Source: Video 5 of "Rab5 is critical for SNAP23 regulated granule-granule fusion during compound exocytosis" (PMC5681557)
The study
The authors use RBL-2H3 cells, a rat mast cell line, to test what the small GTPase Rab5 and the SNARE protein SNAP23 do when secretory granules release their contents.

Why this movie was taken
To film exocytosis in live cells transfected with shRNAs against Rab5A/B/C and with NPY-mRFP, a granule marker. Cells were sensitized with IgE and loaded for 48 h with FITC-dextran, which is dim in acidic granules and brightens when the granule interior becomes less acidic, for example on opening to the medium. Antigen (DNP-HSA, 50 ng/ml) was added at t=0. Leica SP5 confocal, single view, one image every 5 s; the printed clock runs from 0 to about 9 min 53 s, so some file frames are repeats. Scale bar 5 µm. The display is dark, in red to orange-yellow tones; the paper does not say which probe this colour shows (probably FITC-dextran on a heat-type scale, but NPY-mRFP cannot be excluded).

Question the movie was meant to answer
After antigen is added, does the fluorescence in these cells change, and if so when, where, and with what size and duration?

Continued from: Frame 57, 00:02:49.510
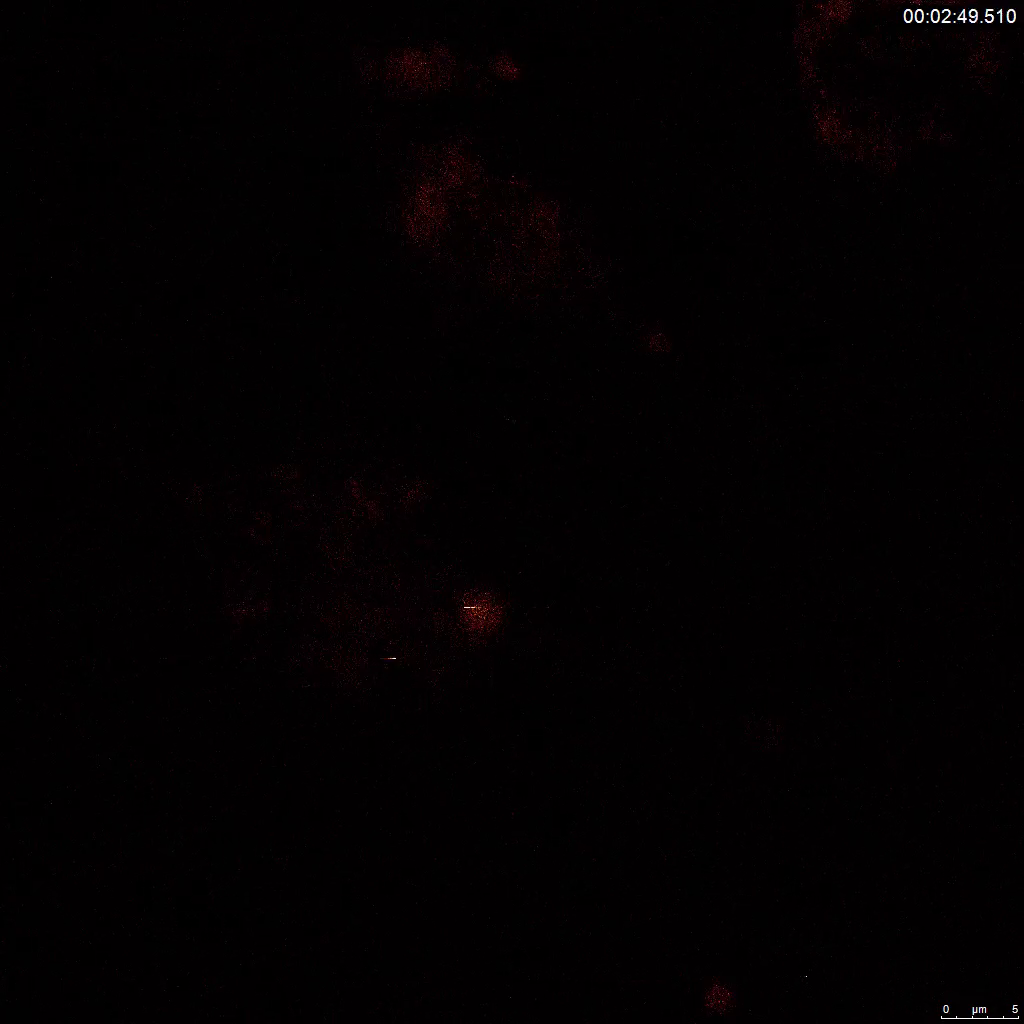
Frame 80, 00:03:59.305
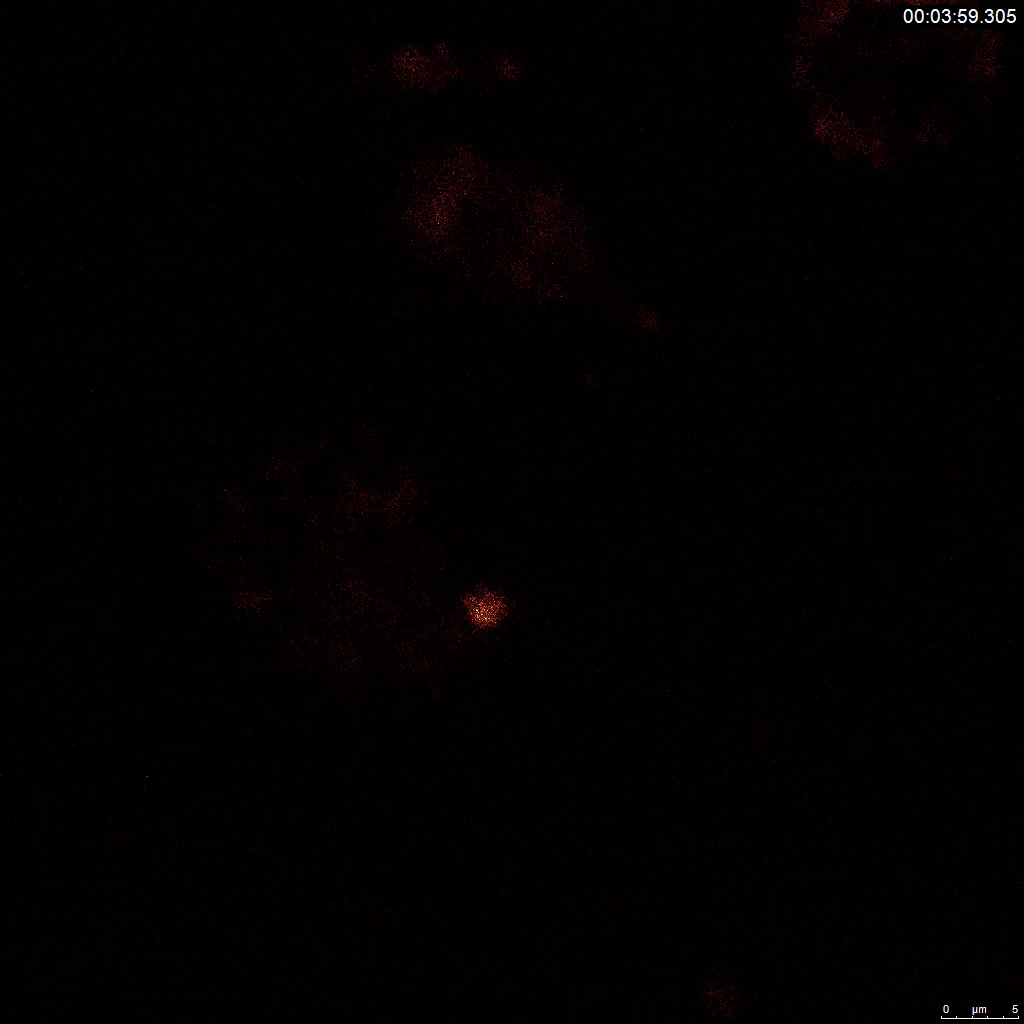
The lower cell's marginal body brightens steadily through this minute, but the cells still show no clear granule opening. The body tightens from roughly 3.3 to 2.8 µm as it brightens, with no abrupt jump, spreading cloud or later fade. Meanwhile the isolated body near the lower edge blurs and nearly vanishes, so the focus shift that began around 2:40 is probably still continuing. Focus may not explain everything, because the rest of the lower cell changes little. If the signal is FITC, this compartment could also be slowly losing acidity, through reduced proton pumping, a leak or a narrow fusion pore. Its size fits an enlarged compartment or granule cluster, but its presence from the start means it need not have formed after antigen or depend on Rab5 loss.

The middle cell has almost stopped travelling, yet its trailing body still creeps about 1.5 µm closer over 70 seconds. That pace, far slower than the early recoil, fits residual actomyosin contraction drawing in a tethered process.

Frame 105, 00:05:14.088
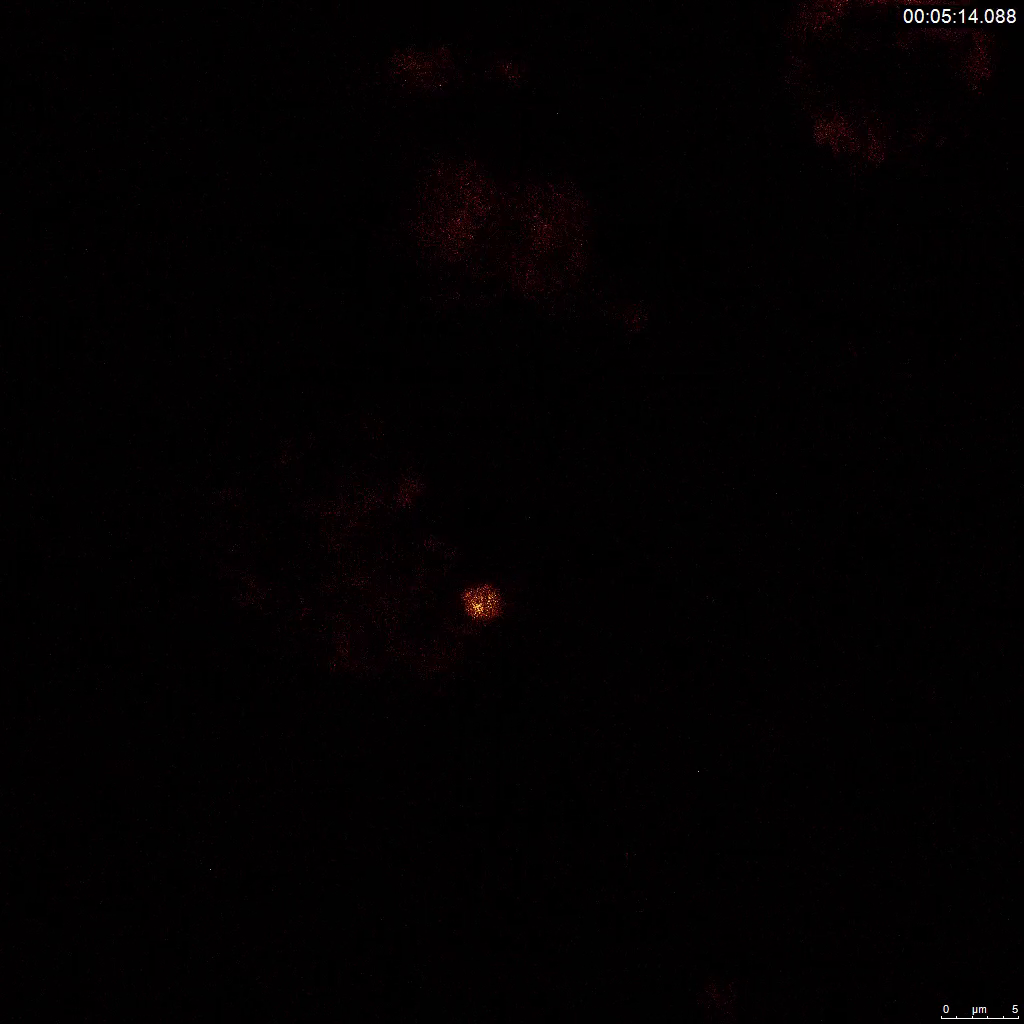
The lower cell keeps its bright marginal body for another 75 seconds, and no granule in any cell clearly opens by 5:14, well beyond the early signalling lag. The body gains a little intensity, tightens to about 2.5 µm and creeps some 0.5 µm along the cell edge, without a flash, cloud or fade. A fully open granule would probably lose its dextran, so this fits a persistent, less acidic compartment better. The isolated body near the lower edge stays faint and blurred, suggesting the focal plane has largely steadied, although slow refocusing or movement of the marginal body itself could still explain its gain.

The middle cell has stopped advancing and becomes rounder: its former leading region slips back roughly 1 µm, while the trailing body draws about 1 µm closer. Convergence from both ends suggests actomyosin contraction with weakened adhesion at the front too, rather than continued migration, though a change in the sampled depth could exaggerate it. Its granule-filled regions do not brighten as it contracts, so reshaping proceeds without detectable release.

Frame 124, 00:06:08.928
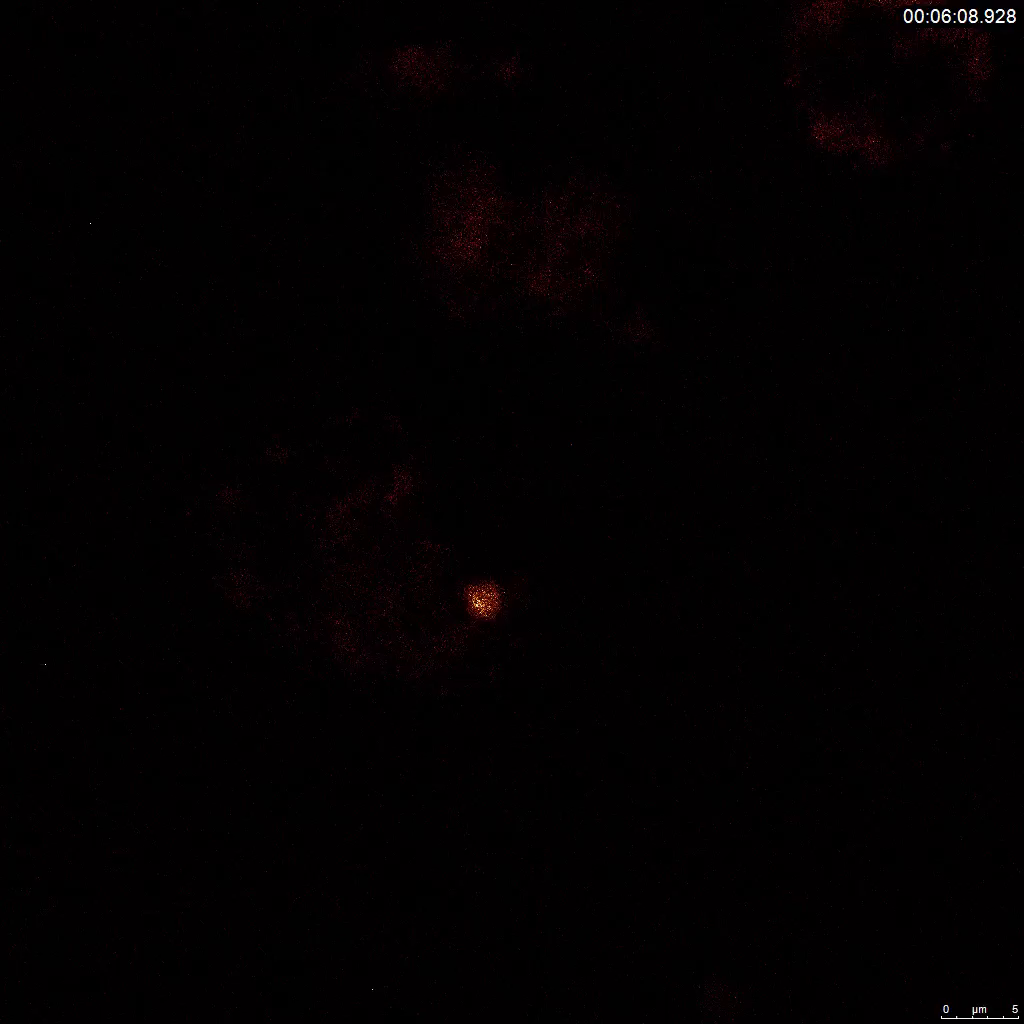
The cells still release nothing detectable at just over six minutes, but the middle cell now reverses its travel. Its former leading region slips back another 1 µm or so, gradually, while the trailing region shifts or spreads by about 1–2 µm toward the tapered end. The process tip beyond that end no longer approaches and shifts about 1 µm the same way. Both ends moving together argues against my idea of continued contraction from both sides; the cell has probably relaxed and is re-spreading or swaying on weak adhesions. A cell tilting or changing height could look similar.

The lower cell's marginal body keeps its size of about 2.5 µm and its brightness within flicker, so its earlier gain has levelled off. If the signal is FITC, this steadiness fits a sealed, weakly acidic compartment better than an open one losing dextran. A control-plasmid cell filmed in the same study flashes abruptly between about 2:45 and 5:10 after antigen, so this silence spans a period in which release could be expected. A few cells cannot show that Rab5 loss is the reason.

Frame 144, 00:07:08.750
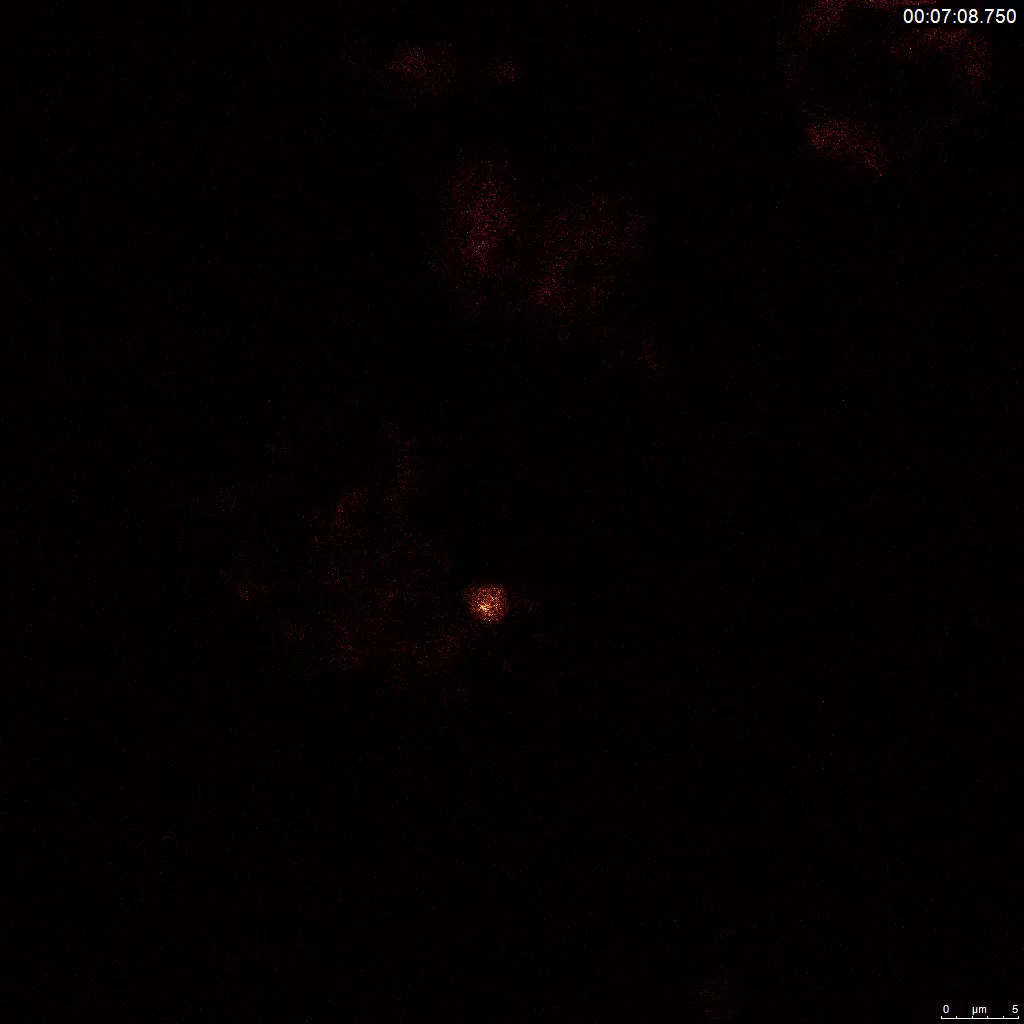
The middle cell keeps moving back toward its tapered end, while no granule in any cell detectably opens by just over seven minutes. Both granule-filled regions drift about 1 µm that way in small steps, and the process tip moves about 1.5–2 µm farther out. The upper cells hold their places, so stage drift is unlikely. Because the tip moves away at least as far as the cell does, renewed protrusion or re-spreading toward that end now fits better than continued retraction. Passive swaying is less likely for movement sustained this long, but a slow height change could still contribute.

The lower cell begins to reshape as well: the cluster of granules at its upper edge stretches about 1 µm outward into a short arm, probably as the cytoplasm holding them is drawn or pushed that way. Its marginal body creeps about 0.4 µm outward, keeping its size and its brightness nearly level. If that signal is FITC, the compartment has probably neither become much less acidic nor lost much dextran in this minute. Ongoing movement without flashes suggests these cells remain active while their granules stay closed, although whether antigen signalling drives that movement is unknown.

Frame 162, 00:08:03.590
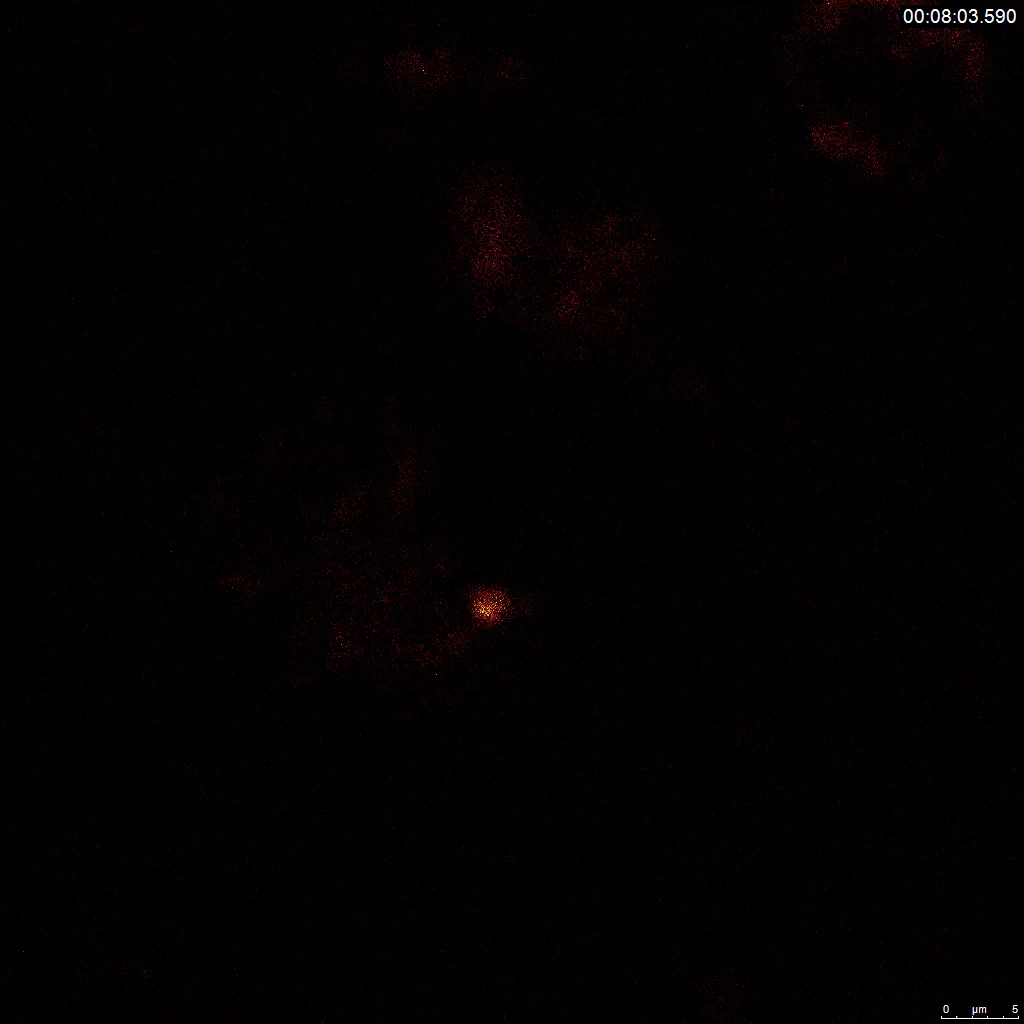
The middle cell extends further toward its tapered end, while no granule in any cell detectably opens by just over eight minutes. Its two granule-filled regions drift about 1–2 µm that way, but the process tip moves roughly 3.5 µm in the same direction, in fairly steady steps, with a faint strand still joining it to the cell. The widening gap supports a lengthening process carrying a granule or granule cluster outward, probably driven by actin or microtubules, and weakens passive swaying and an independent fragment. The tip body becomes very faint as it goes, without flashing first; thinning or leaving the optical section explains this better than release.

The lower cell's marginal body shifts outward by only 0.2–0.3 µm and keeps its width, but it now loses a little under a tenth of its signal while the middle and nucleus-bordered cells hold theirs. A slow fade without widening or a cloud could be bleaching, a slight rise or fall of this part of the cell, re-acidification or slow dextran loss; it is not the burst expected of an opening granule. A dim patch just outside it was already present a minute ago and does not spread, so it probably marks another compartment or thin cell edge rather than escaping dextran.

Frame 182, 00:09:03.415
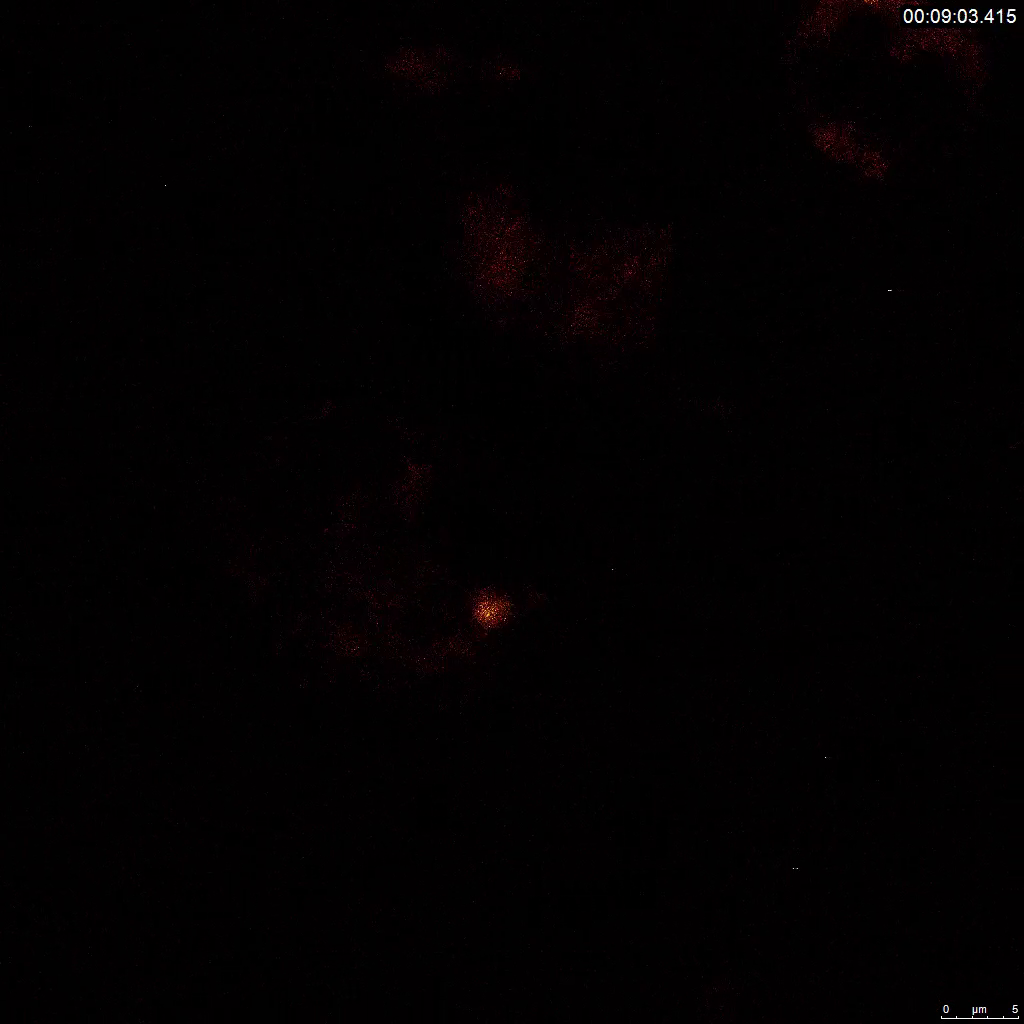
The middle cell still reshapes toward its tapered end, and no granule in any cell detectably opens by just over nine minutes. Its two granule-filled regions move about 1 µm that way, mostly in the second half of the minute, while the process tip travels roughly 2 µm. The tip has slowed from about 3.5 µm in the preceding interval but still outpaces the cell, and a very faint strand connects it to the tapered end, so a lengthening process remains the likeliest account.

The lower cell continues to deform: its upper arm shifts about 0.5 µm, and the dim patch outside the marginal body moves almost 1 µm outward and separates from it. Moving without spreading fits a small compartment or a bit of cell edge better than escaping dextran. The marginal body keeps its size and shifts by only about 0.3 µm, but it loses about another tenth of its signal. The middle and nucleus-bordered cells do not dim with it, so this is not a uniform loss across the field. If it holds FITC, gradual dextran loss or re-acidification is possible, but bleaching of a bright compartment or slow movement out of the focal plane would look the same.

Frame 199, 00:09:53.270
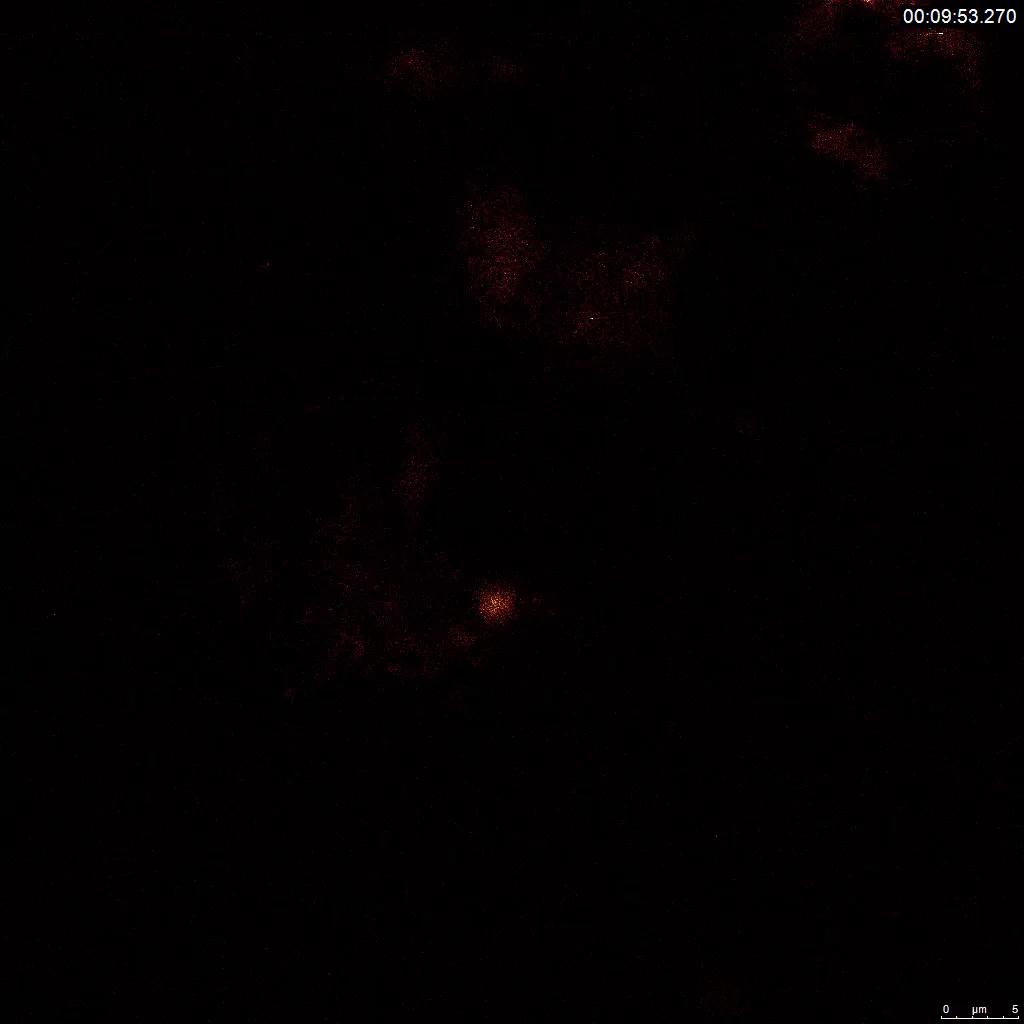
The cells end the recording, nearly ten minutes after antigen, without any granule detectably opening. The lower cell is still slowly deforming: its upper arm and marginal body both shift about 0.5 µm the same way while the upper cells hardly move. Cell movement therefore explains the body's creep better than drift. The body stays about 2.5 µm wide but loses about another tenth of its signal, leaving it roughly 30% below its level at five to six minutes. It sheds no visible cloud, so slow dextran loss, re-acidification, bleaching and a change in depth all remain possible.

The middle cell's granule-filled regions have almost stopped, while the barely visible body at its process tip drifts roughly 2 µm farther out. This fits a process still lengthening.

Over the whole movie, the main intensity changes were slow or tied to focus: the marginal body rose from about three to five minutes, held for a minute or so, then declined. A control-plasmid cell in the same study, shown in the same kind of display, instead lights compartments severalfold within one image; one lasts about 40 seconds. That supports FITC as the probe here and makes this silence informative. It fits impaired release after Rab5 knockdown, but these cells are dimmer than the control, and weak antigen response, faint loading or events outside the optical section could also explain it.

